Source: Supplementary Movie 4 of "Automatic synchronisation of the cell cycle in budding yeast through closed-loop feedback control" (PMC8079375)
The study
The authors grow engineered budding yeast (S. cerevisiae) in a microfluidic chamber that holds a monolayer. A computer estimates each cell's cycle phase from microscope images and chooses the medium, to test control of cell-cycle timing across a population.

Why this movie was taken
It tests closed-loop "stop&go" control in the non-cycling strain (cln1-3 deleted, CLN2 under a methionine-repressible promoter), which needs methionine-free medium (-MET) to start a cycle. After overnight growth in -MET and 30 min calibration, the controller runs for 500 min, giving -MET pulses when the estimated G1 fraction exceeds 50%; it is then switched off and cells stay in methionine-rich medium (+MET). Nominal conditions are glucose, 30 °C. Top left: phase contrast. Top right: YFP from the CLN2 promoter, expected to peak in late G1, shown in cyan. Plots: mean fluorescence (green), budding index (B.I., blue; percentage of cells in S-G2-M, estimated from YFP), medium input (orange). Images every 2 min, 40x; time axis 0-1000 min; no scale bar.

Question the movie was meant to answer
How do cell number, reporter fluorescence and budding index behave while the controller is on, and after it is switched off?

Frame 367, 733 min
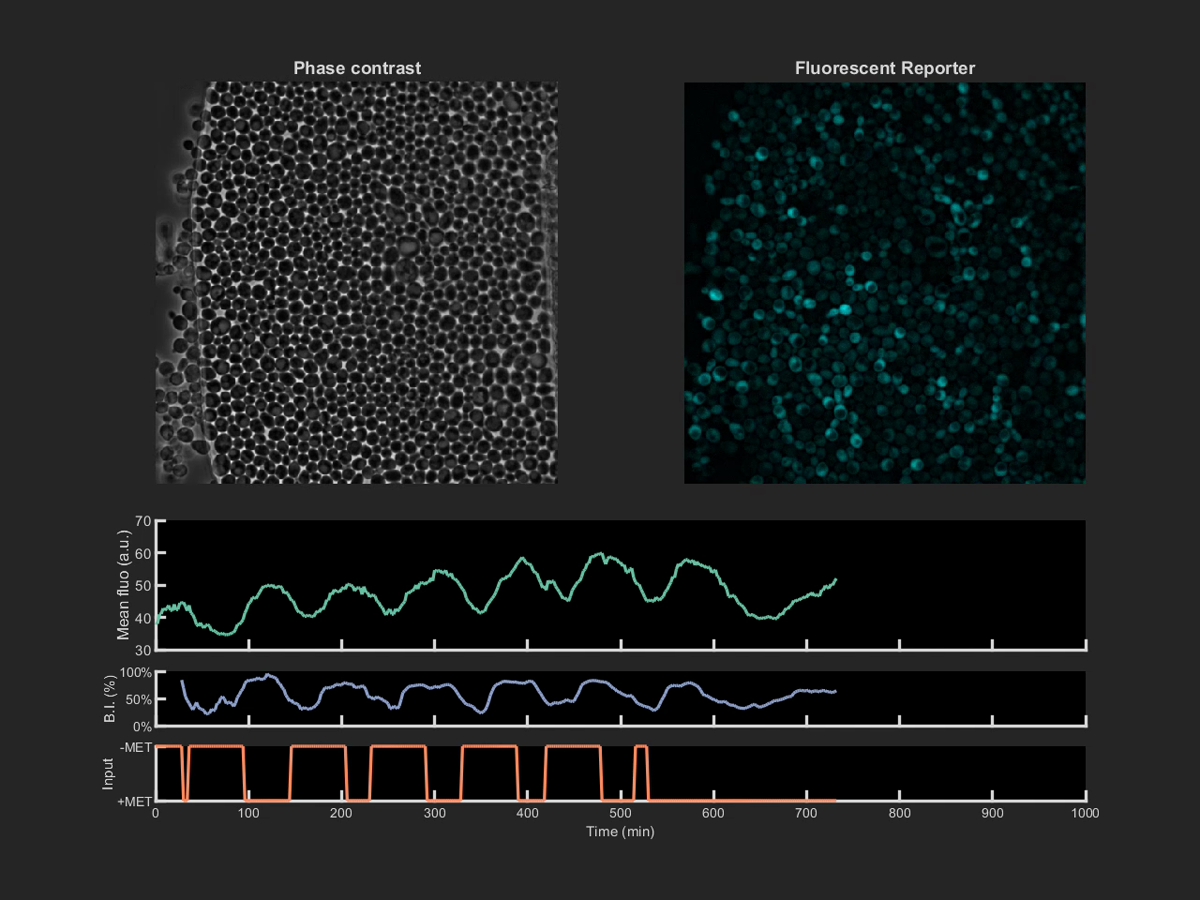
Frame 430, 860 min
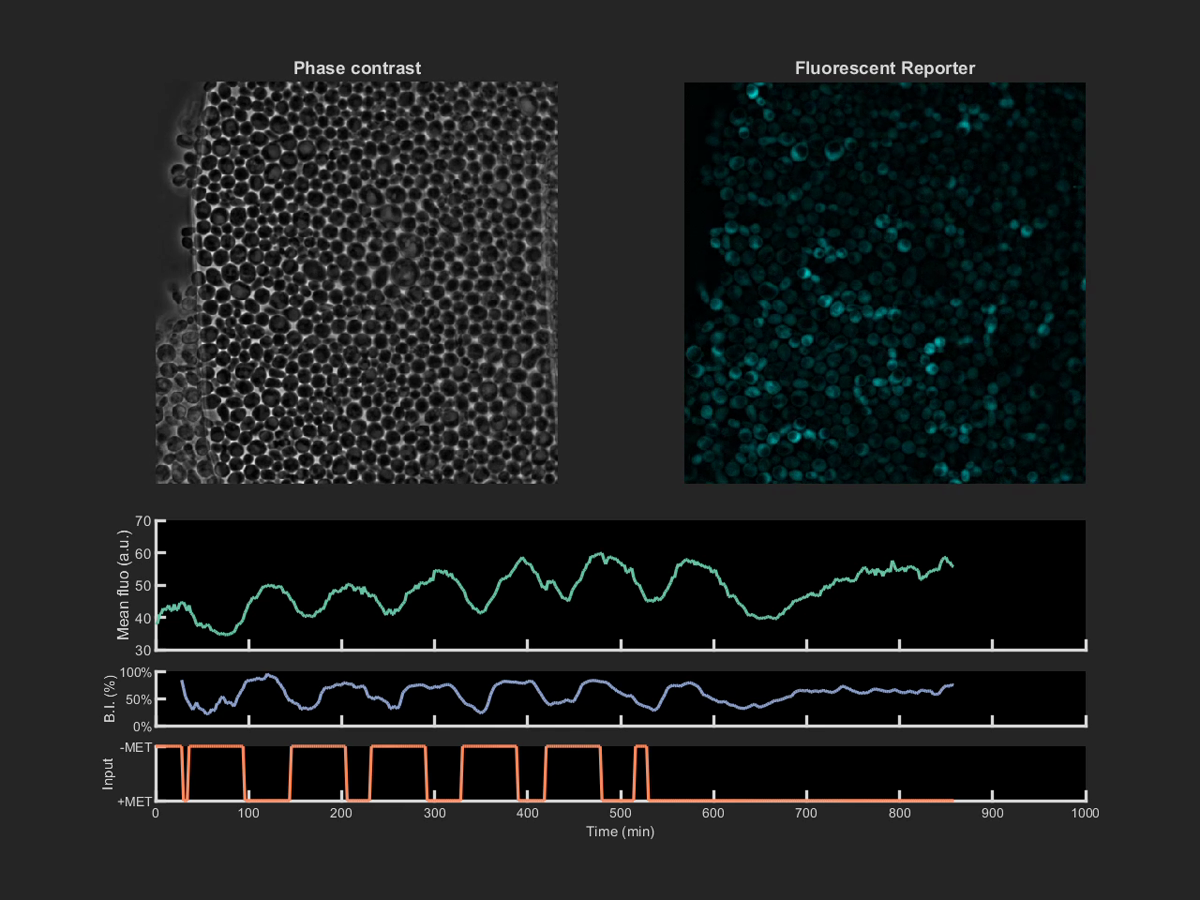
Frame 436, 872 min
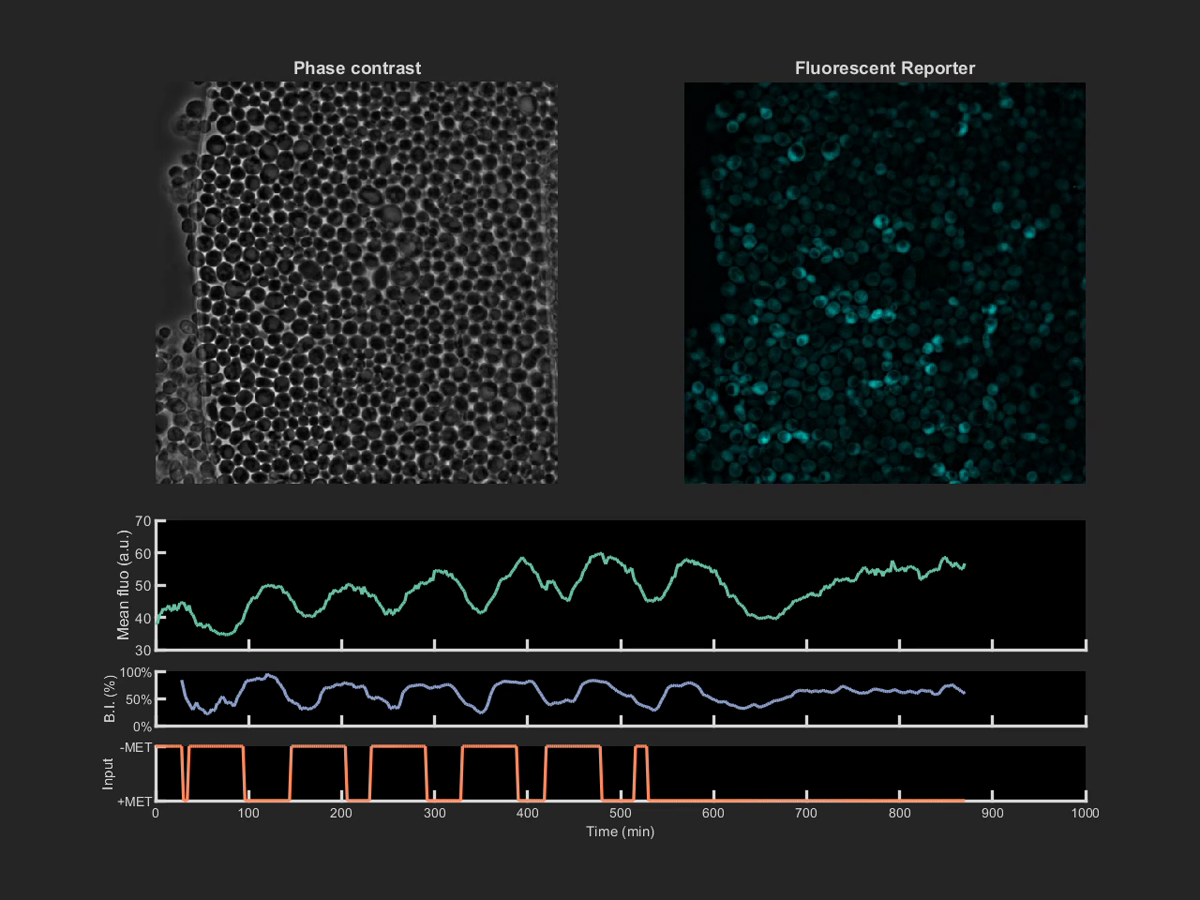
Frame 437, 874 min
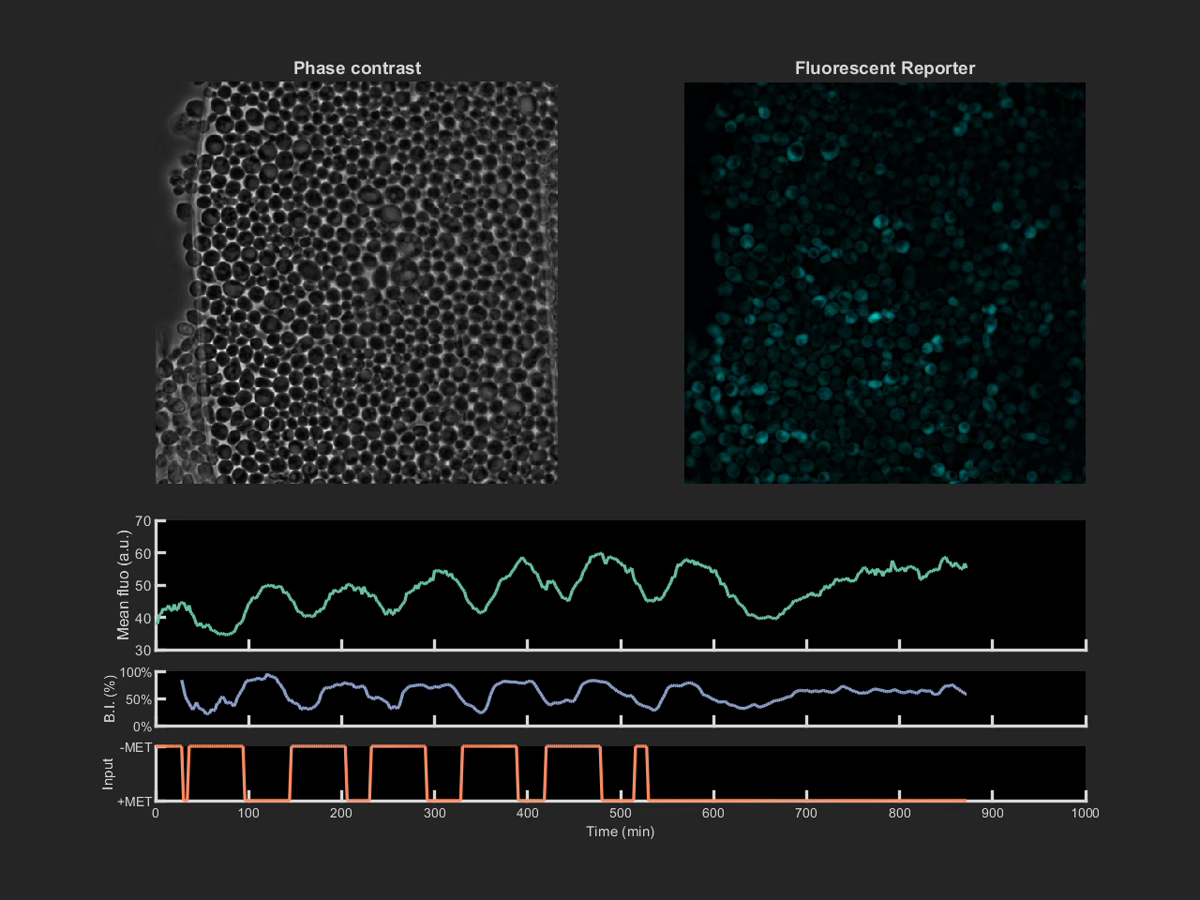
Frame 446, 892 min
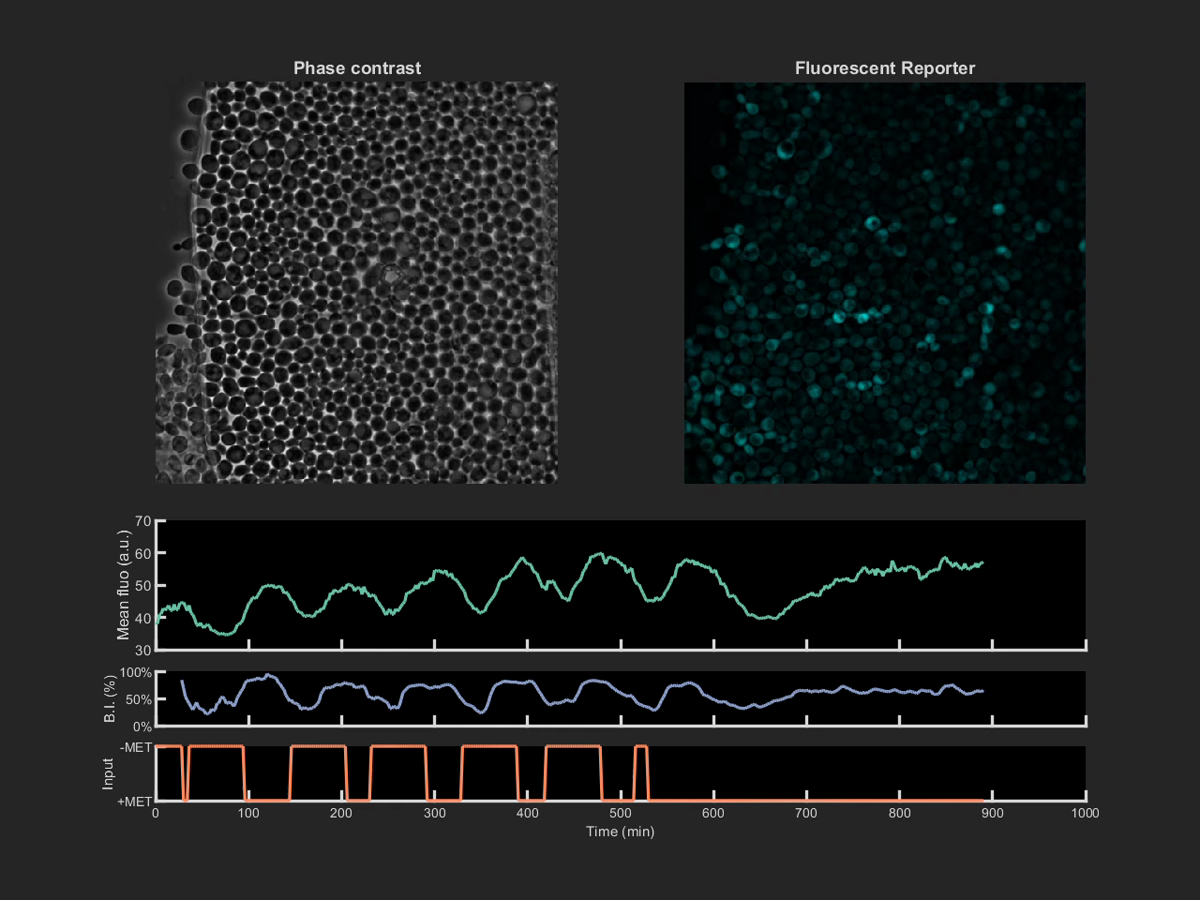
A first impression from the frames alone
The CLN2-promoter reporter climbs for about 350 min in methionine without a matching bud wave. Seen: mean YFP bottoms near 40 at about 650-665 min, then rises to about 63 by 1000 min, above every controlled peak. The rise is slow and patchy, in enlarging cells with few clear buds. Established: growth can dilute Whi5, and Bck2 can activate SBF genes without Cln cyclins. Inference: oversized G1 cells may switch on SBF transcription while lacking the cyclin needed to execute Start, uncoupling the reporter from commitment. Alternatives are MET3-promoter leak, local methionine depletion in the packed sheet, thicker cells, fewer divisions to dilute YFP, and the upward YFP drift also seen in the study's constant -MET movie.

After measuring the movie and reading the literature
Some blocked yeast restart, lifting the reporter
After the controller is switched off, the average reporter recovers while at least half of the cells that could be followed pulse out of step as if cycling again, and the largest cells end up the dimmest; the source paper already plots this recovery and mentions slow, leaky escape.

Limits first. The movie has no bud-neck marker, constitutive reporter or methionine readout, so neither completed division nor the cause of escape is tested. My pulse detector finds only 55 of 87 cells in freely cycling Movie 1, so cells without a pulse are not proven arrested. The pulse-to-bud link fails after 840 min (17/58 v 23% expected, p=0.15) and is weak or absent in Movies 1 and 3.

Yeast lacking their own G1 cyclins should stop before Start in methionine and merely grow. After the controller is off, the mean CLN2-promoter signal recovers from 40 at 650 min to about 63 at 1000 min, and cells enlarge: median area 352 to 623 px2. Exceeding the controlled peaks is not general; the +MET replicate recovers only to about 48, below its peaks.

The budding index does recover, from 32% to 65%, matching freely cycling Movie 1. It is derived from YFP, so it cannot show uncoupling either way. New small cells continue to appear without a synchronous wave.

Of 237 cells tracked from 690 to 990 min, 106 fired pulses that rose and fell at scattered times (122 with a scale-free detector); 25 repeat gaps had a median of 122 min. New small cells lay near 51/152 pulses, against 23% for the same cells at random times (p=0.002), and 57/123 against 35% in the first half. Pulsing cells enlarged slightly less. By the end the largest fifth was dimmest, 0.89 v 1.43 for the smallest, although at frames 325-335 it was brightest, 1.70 v 1.20. Cells without a detected pulse may also brighten by 4-9 units.

I infer that a substantial subset escapes the block and cycles out of phase, giving a raised, flat average. This best fits the recovery up to about 840 min (70%). The later rise is unexplained; the slow drift also seen in constant -MET Movie 1 is a candidate, and rescaled display frames prevent a check.

The source paper contains this. Fig. 3g plots the climb, Supplementary Fig. 1a-b shows trough and recovery in constant methionine in an uncrowded field, and Supplementary Fig. 6g repeats it. The text attributes late replication to possible promoter leak. Earlier work on the same design found transient reporter activity in blocked cells, unchanged by bck2 deletion. Only timing and single-cell detail are added. Ordinary finding; low interest.

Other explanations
1. Oversized G1 cells switch on SBF without Start (first reader). For: largest quintile brightest at frames 325-335 (1.70 v 1.20); non-pulsers may rise 4-9 a.u.; 101/152 pulses lack a detected new cell. Against: by frames 490-500 the largest are dimmest (0.89 v 1.43); final area v brightness r=-0.15 in 289 tracked cells; 56/237 strictly dim cells grew 372->837 px2 while relative YFP fell 0.72->0.57 (selected for being dim, so illustrative only); first pulse v initial area rho=-0.14, p=0.15. PMC2797597: transient reporter activity in blocked cells, unchanged by bck2 deletion, over a shorter time. About 10% as main driver. Unrun: bck2 deletion, WHI5 dose.
2. Methionine depletion in the dense sheet as cause of escape. For: full chamber. Against: Supplementary Fig. 1a-b recovers with about 50-110 cells in the field; pulsers not clearly clustered. About 15%. Unrun: faster flow.
3. Drift or haze (thickness, illumination, YFP retention). For: Movie 1 mean doubles in constant -MET; panel cell medians do not follow the late rise (inconclusive because of rescaling); the late pulse-bud link fails. Against: the fast 660-760 min rise coincides with B.I. recovery and new pulses; cycling-strain movies do not drift. About 10% for the early recovery, about 35% as main source of the rise after 840 min.
4. Residual entry from the last -MET pulse (ended about 531 min). Against: that wave peaked near 580 and fell to a trough at 650. About 3%.

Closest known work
Nearest: PMC8079375 (source; opened). Same strain; recovery plotted in three +MET runs and leaky escape stated. What is left as new is only detail: the single-cell split, the size ranking and a restart about 2-3 h after the last -MET pulse, against 'at least 6 h' in the text (though its own Supplementary Fig. 1a-b shows recovery before 6 h).
PMC2797597 (opened by passages): same cln1,2,3 MET3pr-CLN2 design with CLN2pr-Venus; blocked cells are large; reporter transient after a pulse, same in bck2; no long +MET climb in the passages read.
PMC2194624 (opened by passages): same design in microfluidics; reports that all cells arrest in 1x Met; no late escape in the passages read.
PMC4016136 (abstract only, not opened): model of periodic MET3-driven CLN2 in cln3 cells; does not test escape.

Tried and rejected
Flow divergence as growth rate: rejected, underestimates in cycling Movie 1. Absolute panel intensity: rejected, apparent per-frame scaling. Size-dependent order of escape: not found (rho=-0.14, p=0.15). First segmentation run returned nothing; repeated. Scale-free detector at x2.0: main 91/237 v Movie 1 27/87 and Movie 3 20/83, so the ranking of movies depends on threshold and pulser fractions are not absolute; at x2.0 Movie 1's full-window pulse-bud link was 12/29 v 52% expected (p=0.94), Movie 3's 7/22 v 29% (p=0.48). The growth difference between pulsers and non-pulsers is lost in main's late window at x2.0 (p=0.2).

